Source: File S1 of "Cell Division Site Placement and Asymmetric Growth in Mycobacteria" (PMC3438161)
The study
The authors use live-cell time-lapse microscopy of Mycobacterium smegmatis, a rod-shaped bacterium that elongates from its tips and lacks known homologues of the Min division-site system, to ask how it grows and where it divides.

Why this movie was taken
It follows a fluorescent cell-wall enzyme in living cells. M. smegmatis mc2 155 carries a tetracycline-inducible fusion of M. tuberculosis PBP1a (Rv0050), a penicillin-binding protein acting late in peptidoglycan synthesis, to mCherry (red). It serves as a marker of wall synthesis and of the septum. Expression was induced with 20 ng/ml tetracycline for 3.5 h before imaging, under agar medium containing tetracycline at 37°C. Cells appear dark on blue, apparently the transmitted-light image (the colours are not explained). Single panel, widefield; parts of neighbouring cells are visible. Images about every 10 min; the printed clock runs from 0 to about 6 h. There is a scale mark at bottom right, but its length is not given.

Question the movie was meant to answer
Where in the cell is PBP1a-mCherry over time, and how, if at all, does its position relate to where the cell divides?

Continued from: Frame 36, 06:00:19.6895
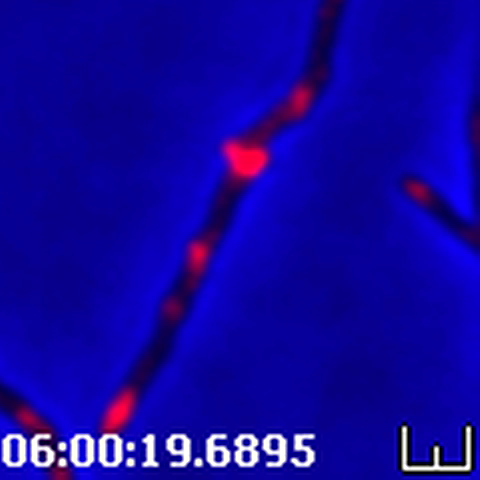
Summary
*M. smegmatis* elongates by adding wall at its poles, then must direct synthesis inward to divide. At 00:00 this cell holds PBP1a-mCherry mainly at one pole, with a weaker focus at the other and faint mid-cell patches. From about 00:40 a cluster occupies a slightly off-centre site. From 01:50 it outshines both poles, and it stays the main site through 06:00. Many frame-to-frame changes in its shape and brightness were optical.

Growth is slow at first, about 9% in 70 minutes, then faster, with length doubling in roughly 4.6 hours. By 04:50 the rod is about 1.9 times its starting length. From 03:10 to 06:00 the bend patch gets no farther from the mid-cell site, although the segment beyond it lengthens by about half by 05:00, which supports tip growth.

The cell then divides, almost certainly. Between 05:00 and 05:20 the rod kinks at the PBP1a site and its outline becomes stepped on both flanks. By 06:00 two corners project on opposite sides, making the outline there over 1.6 times the rod's width. Little narrowing precedes this, as expected if a finished septum splits suddenly: *M. smegmatis* daughters are known to snap apart in about 10 ms [PMC4999543].

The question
PBP1a occupies both poles, fainter patches along the rod, and one dominant site about 42–46% of the way from the initially weaker pole. That site keeps its proportional position while the cell nearly doubles in length, and the daughters part there. In this cell, PBP1a therefore marks the division site more than four hours before any change in shape, and afterwards lies at both new ends. This fits earlier images of the same enzyme, tagged with another red protein, at poles and septa of *M. smegmatis* [PMC2912383]. The movie does not show that PBP1a chooses the site: FtsZ or other early proteins may recruit it. One cell cannot show how variable placement or timing is. In other recordings from this study the mid-cell spot appears at different times and in cells of very different length, so no single length seems to trigger it.

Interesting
1. The new ends slip out of line over about 40 minutes without measurable elongation. They may have snapped partway and then shifted as the agar or the growing old poles pushed them. I am confident of the step, fairly sure it is separation, and unsure of the mechanics. Ectopic growth tips from excess enzyme are a less likely alternative [PMC4483258]. In the neighbour, an end rich in PBP1a later grows out past the junction with the adjoining rod, as a new pole might. Stain membrane and new wall, image faster, and include uninduced cells.

2. At 05:50–06:00 the bend patch and inner spot brighten sharply, each roughly 40% of the way from the new ends toward an old pole. They could be next-round division sites, already loading before the daughters are fully apart, or enzyme held on older wall. Their steady spacing is secure, their role speculative. Follow them through the next division with labelled FtsZ.

3. The poles start unequal in PBP1a, yet both halves lengthen by a similar factor between 01:10 and 05:00. Enzyme abundance may not set growth rate. I am moderately sure, though focus affects brightness. Pulse-label new wall with fluorescent D-amino acids in cells of known pole age.

